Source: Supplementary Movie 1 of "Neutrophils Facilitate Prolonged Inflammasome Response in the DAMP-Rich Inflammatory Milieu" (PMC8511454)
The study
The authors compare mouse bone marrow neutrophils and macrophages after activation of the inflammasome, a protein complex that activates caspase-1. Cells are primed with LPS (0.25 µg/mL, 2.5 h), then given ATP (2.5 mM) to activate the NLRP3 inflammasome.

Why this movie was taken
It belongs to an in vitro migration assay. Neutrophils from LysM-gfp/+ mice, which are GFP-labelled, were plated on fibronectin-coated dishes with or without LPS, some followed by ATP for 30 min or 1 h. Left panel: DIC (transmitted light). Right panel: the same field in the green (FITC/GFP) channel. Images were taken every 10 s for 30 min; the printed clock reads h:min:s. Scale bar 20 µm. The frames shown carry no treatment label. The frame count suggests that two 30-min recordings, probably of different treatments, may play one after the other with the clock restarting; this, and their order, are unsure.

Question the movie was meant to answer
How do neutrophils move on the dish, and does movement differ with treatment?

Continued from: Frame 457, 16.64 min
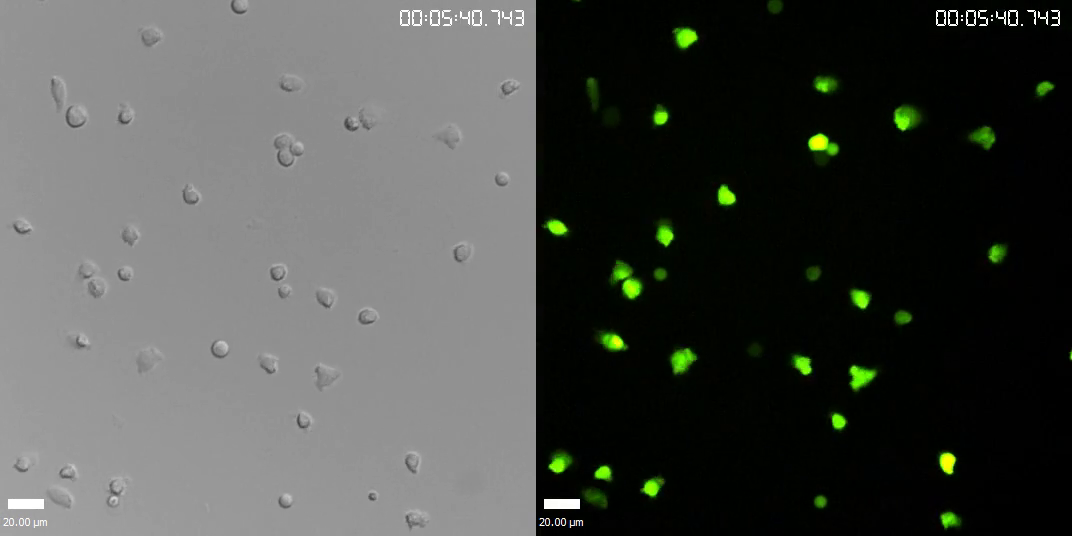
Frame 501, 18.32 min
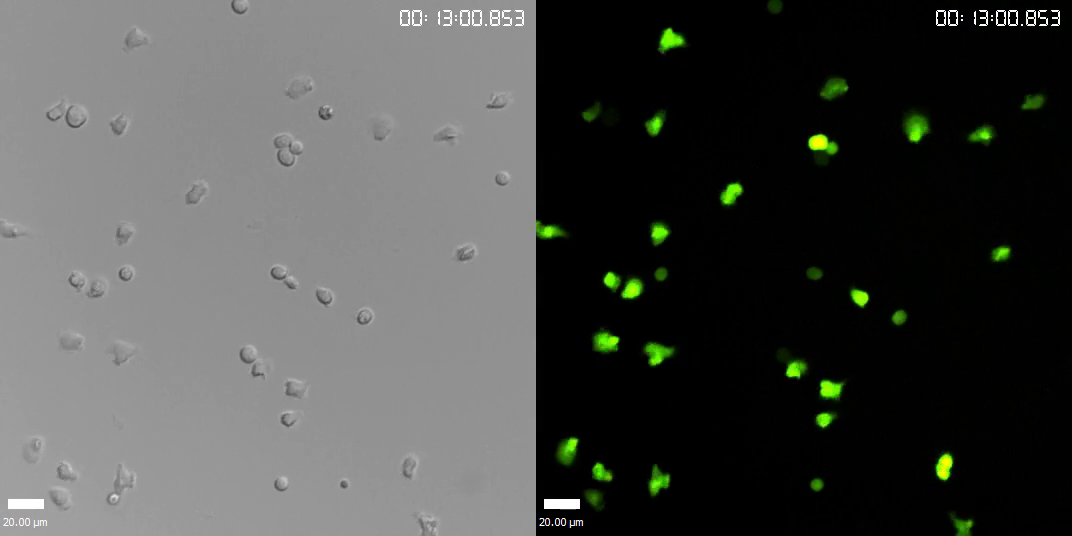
The neutrophils, probably ATP-treated, remain mechanically active, and a few now turn shape cycling into slow crawling. Over about seven minutes a three-lobed cell advances roughly 18 µm with a narrow tail behind, and another, stretching then branching, covers about 14 µm (2-2.5 µm/min). Nearby round cells stay fixed, so these two are probably pulling on the dish through actin and integrins. Most others still move less than 10 µm. One stretches, trails a dim tail, flattens and becomes compact again about 8 µm away, suggesting front protrusion followed by rear contraction.

A dim cell beside a large round neighbour fades as it spreads, then brightens as it compacts. Leaked GFP would not return, so this reversal favours thinning over lysis.

A round, GFP-poor cell drifts about 16 µm and stops close to an attached neutrophil, which then spreads and moves toward it. This is not clear contact capture: another drifting round cell slows over the same two or three minutes, so the flow probably slackened. Later, a small body and a dark round cell drift together the opposite way, as expected if the flow then reversed.

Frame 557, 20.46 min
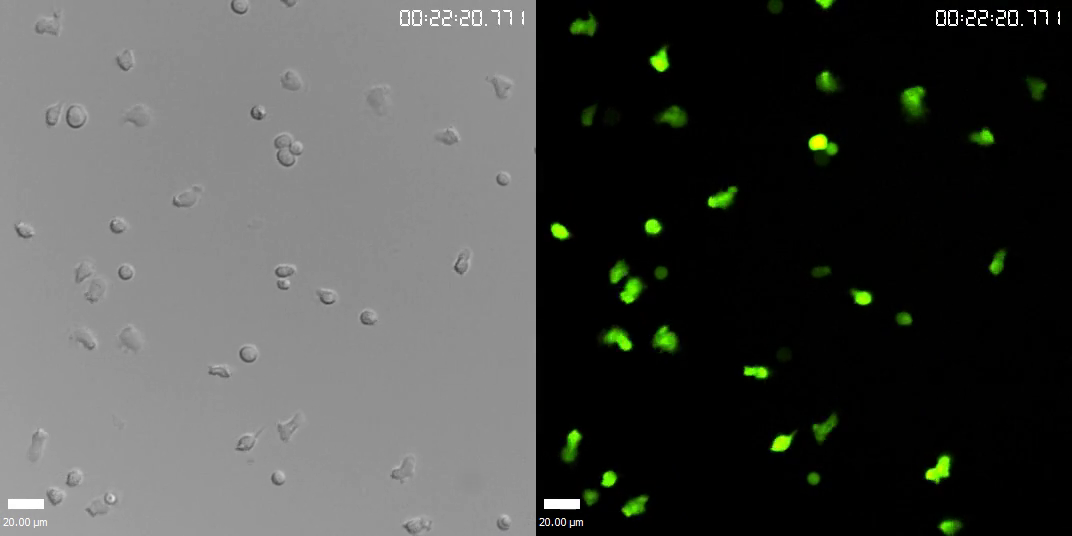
A few of these neutrophils, probably ATP-treated, now sustain the whole crawling cycle, so the cytoskeleton can still coordinate front, grip and rear well into the recording. The clearest crawler leaves a touching neighbour and covers about 40 µm in 9 min (roughly 4 µm/min), nearly twice the speed I reported last time. Its bright body leads and a narrow tail trails behind, which suggests actin pushing the front while myosin pulls in a rear whose adhesions release late. The neighbour stretches to about 20 µm but stays put. Another neutrophil slides past the round, GFP-poor cell that had stopped beside it and moves about 20 µm, while the round cell stays fixed. Stage drift is therefore excluded, and the round cell is probably holding the dish itself rather than its neighbour.

Most others still only cycle in place. A dark round cell drifts about 37 µm, touching an attached neutrophil but then continuing, so contact does not always stop a drifter. The drift shares the crawlers' sideways direction, so flow may help them.

The crawlers keep bright GFP, giving no sign of lysis.

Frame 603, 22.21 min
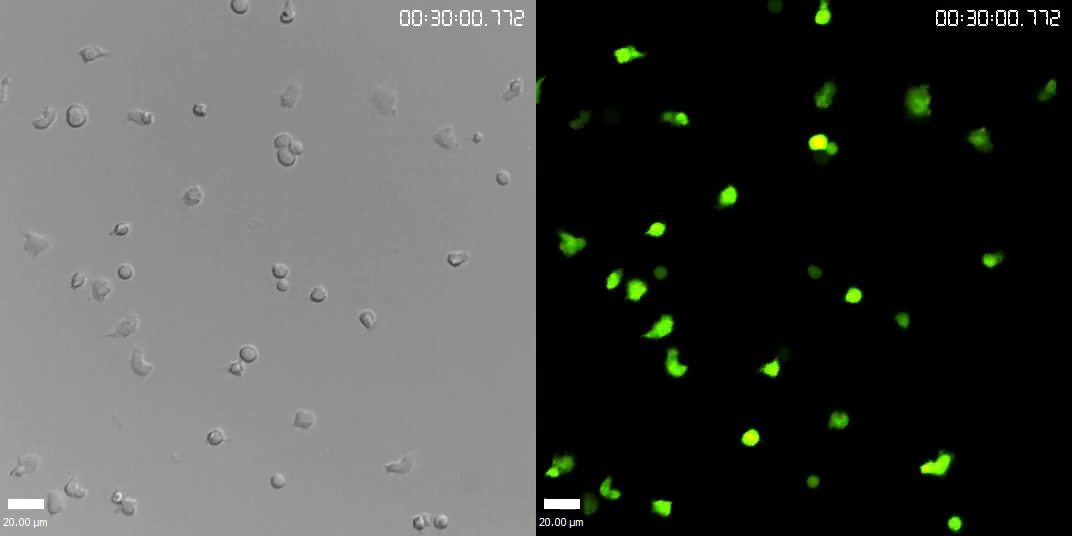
These neutrophils, probably ATP-treated, still generate their own traction at the end of the 30-minute recording. The strongest evidence is a cell that extends a narrow tail, pulls forward and covers about 25 µm in under 8 min, opposite to the drift of two loose round bodies, as its touching neighbour moves about 14 µm aside. The fastest crawler travels about 40 µm (5-5.5 µm/min) out past the field edge, largely across the drift. Flow cannot explain either, so I now give it less weight than in my last note.

The earlier tailed crawler advances about 18 µm, then retracts its tail and becomes compact, still bright: probably rear release and contraction rather than death. Another reverses direction and ends against a round cell, while many others only reshape.

Cytosolic GFP persists, so large-scale lysis is not evident after the ATP trigger. Intact, motile cells fit neutrophil resistance to pyroptosis, but caspase-1 activity itself is not shown.

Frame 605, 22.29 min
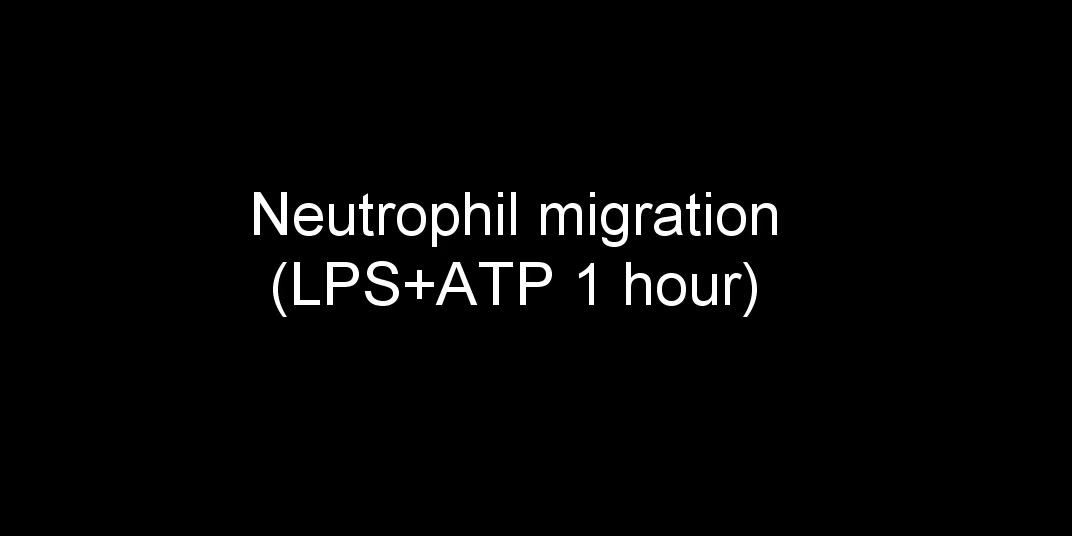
No cells are visible in this interval, but a title card announces LPS plus ATP for 1 hour, so a fourth recording should follow. The card sequence strengthens the reading that the neutrophils just seen, still crawling and GFP-filled, had received ATP for 30 min.

A longer exposure tests whether that resilience lasts. In other work, gasdermin D pores and potassium loss can take time to harm a cell, and neutrophils also tend to die spontaneously in culture, so delayed damage is possible. If it occurs, more cells should stay rounded, stop reshaping, detach or fade without recovering. If neutrophils keep resisting pyroptosis, they should still spread and crawl with bright cytosolic GFP.

If ATP stayed in the dish during imaging, the last recording would already have approached 1 hour of exposure, but this is not stated. The next field is probably a different dish, so only populations can be compared.

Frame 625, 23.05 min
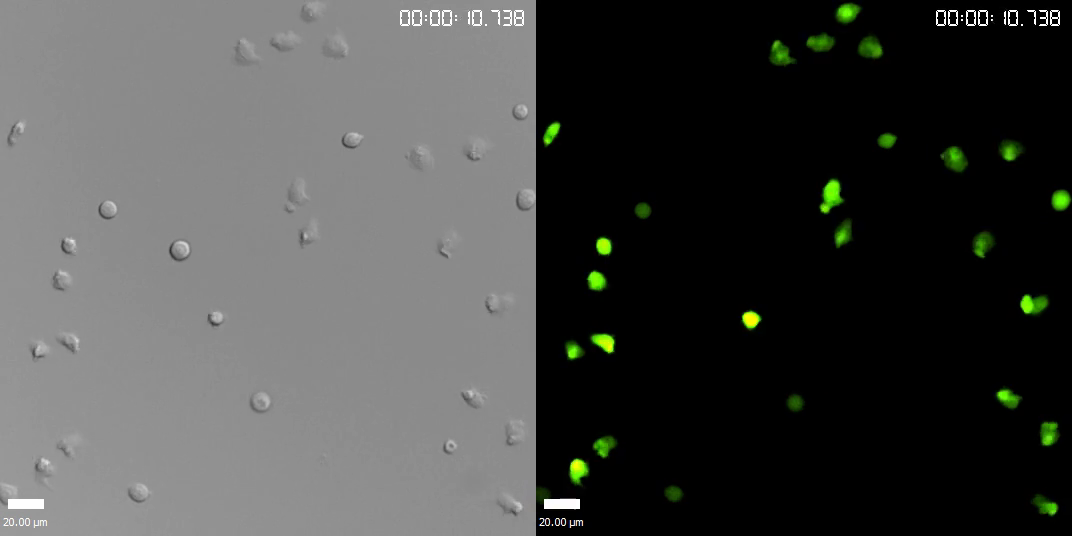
These neutrophils, given ATP for 1 hour according to the title card, are still intact and attached, so longer exposure has not produced the wholesale rounding or fading that delayed pyroptosis would predict. The clock reads only about 10 s, so they spread before imaging began. Most GFP-bright cells are flattened or lobed, about 10-15 µm across, and barely raised in DIC. Several hold a bright, thick body beside a dimmer, thinner lobe, probably a cell body with an actin-driven lamella. One bears a small GFP-filled knob, which could be a bleb, a forming tail or a small attached fragment.

A few bright cells stay compact. The smooth round cells with faint GFP, and one about 12 µm wide with none visible, keep crisp outlines unlike lysed ghosts, so they are probably other marrow cells or low expressers, as before.

Retained GFP argues against widespread rupture among the cells still attached, but any that died and detached earlier would be missed. Movement cannot yet be judged.

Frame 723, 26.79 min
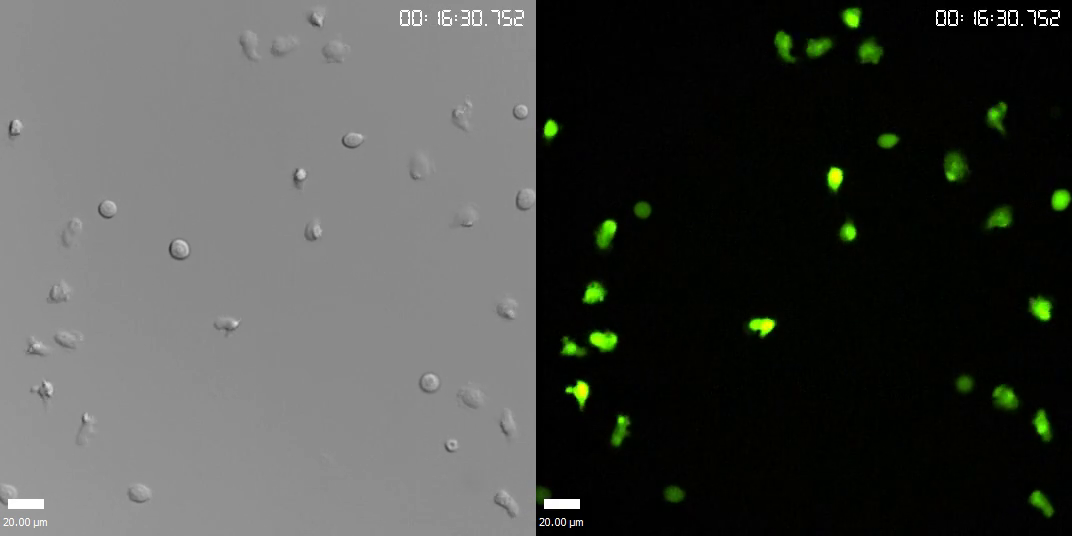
After 1 hour of ATP, these neutrophils still generate traction, so longer exposure has not stopped the crawling machinery. The clearest crawler covers about 42 µm in 16 min, fastest between 5.5 and 11 min (roughly 4.5 µm/min), with a narrow tail trailing. It probably pushes forward with actin while myosin pulls in a late-releasing rear. Two cells on the opposite side shift about 17-20 µm, broadly the same way; a weak shared bias is possible, but fixed round neighbours exclude stage drift.

Most others only cycle in place: the bright isolated cell extends lobes on changing sides, compacts near 14 min, then re-extends, ending only about 7 µm away.

A round, GFP-poor cell travels about 95 µm without polarising, largely across the main crawler's path, then stops near 11-14 min without touching a neighbour, so it probably gripped the dish or the flow faded.

One cell dims while spread, then brightens as it contracts, favouring thinning over leakage. Widespread lysis remains unseen.

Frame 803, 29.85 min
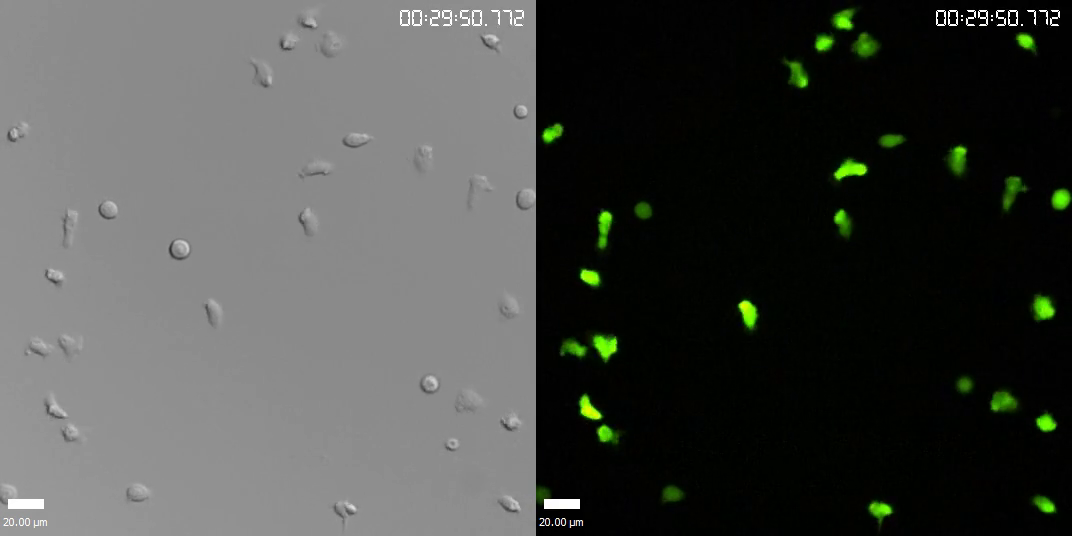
After 1 hour of ATP, the neutrophils are still alive and crawling at the end of the recording. One attached cell sustains the most directed movement, covering about 45 µm in 13 min (roughly 3.5 µm/min, with pauses and a late turn). Another leaves its cluster in nearly the opposite direction, shifting about 17 µm, which weakens the shared bias I suggested last time. Round, GFP-poor cells all stay put, so flow or stage drift explains little here; the crawlers probably pull through integrins and actin. A newcomer enters at the field edge after about 23 min and ends trailing a thin tail.

Most others still cycle in place. The isolated bright cell compacts, briefly stretches, compacts again and re-extends within about 10 µm of its starting site, dimming as it thins.

No widespread GFP loss is seen. Across the labelled conditions, ATP does not abolish the spreading and intermittent crawling seen with LPS alone. That fits resistance to pyroptotic lysis, which other work reports for mouse marrow neutrophils given LPS and ATP [PMC7200749], but caspase-1 activity is not measured, and modest speed differences would need tracking.

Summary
Neutrophils crawl when actin protrusion, probably gripping fibronectin through integrins, is coordinated with myosin contraction and release of the rear. The movie shows how often these steps combine in four title-carded recordings. In untreated cells (0.01-6.87 min), most stay round and many drift together, probably carried by fluid, while a few spread or crawl. After LPS (7.71-14.51 min), most GFP-bright cells are already spread; they retract, re-extend and shift in separate directions, and by 12.14 min a subset crawls at 3-4.5 µm/min. With LPS plus ATP for 30 min (15.35-22.21 min), cells keep reshaping, and a few crawl with trailing tails at about 4-5.5 µm/min. After 1 hour of ATP (23.05-29.85 min), spreading and intermittent crawling persist at up to about 4.5 µm/min. The number of GFP-bright cells holds steady within each recording. Their summed signal does not fall after ATP; it falls by about a quarter with LPS alone, mostly as cells compact early, with no drop in cell number. Widespread lysis is therefore not evident, although cells lost before imaging would be missed.

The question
The movie answers this partly. Attached neutrophils move by stop-and-go crawling: they stretch, advance, pull in a tail and pause, while many only reshape in place. The clearest difference is between untreated cells (0.01-6.87 min), where 22 of 30 GFP-bright cells followed for at least 15 min stay round, and LPS-treated cells (7.71-14.51 min), where none of 31 do. Adding ATP for 30 min (15.35-22.21 min; 3 of 28 round) or 1 hour (23.05-29.85 min; 2 of 22) does not visibly undo this. Among shape-changing cells, rough tracking gives median displacements over 10 min of about 3 µm with LPS, 5 µm after 30 min of ATP and 4 µm after 1 hour, with overlapping spreads. ATP therefore does not abolish movement, but whether it changes speed or the fraction crawling is unresolved: these are single fields, with drift in some. Caspase-1 activity is not measured, so preserved motility despite inflammasome activation is suggested, not proven. In other work, mouse marrow neutrophils given LPS and ATP do not become leaky or lyse as macrophages do [PMC7200749].

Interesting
First, many attached neutrophils protrude repeatedly without travelling, before and after ATP (10.38-29.85 min). Front-rear polarity may be unstable without a chemical gradient, or adhesion too strong. The behaviour is clear, the cause uncertain. Imaging actin, myosin and adhesions, with a chemoattractant gradient or varied fibronectin density, would test this.

Second, some drifting untreated cells come to rest against anchored cells (3.75, 6.87 min), but others stop with nothing touching them. After ATP, one that stopped near a neutrophil did so as the flow slackened and stayed when the neutrophil left (18.32-20.46 min), while another touched a cell and continued (20.46 min). Contact may promote arrest or simply obstruct flow, but grip on the dish and changing flow explain some stops. Confidence is low; controlled flow with integrin or selectin blockade would help separate these.

Third, GFP-poor round cells largely stay unspread beside reshaping GFP-bright cells in the LPS and both ATP recordings. They may be other marrow cells or neutrophil precursors that lack the adhesive response. The association is fairly strong, their identity unknown; Ly6G and lineage staining, with integrin activation measured per cell, would resolve it.

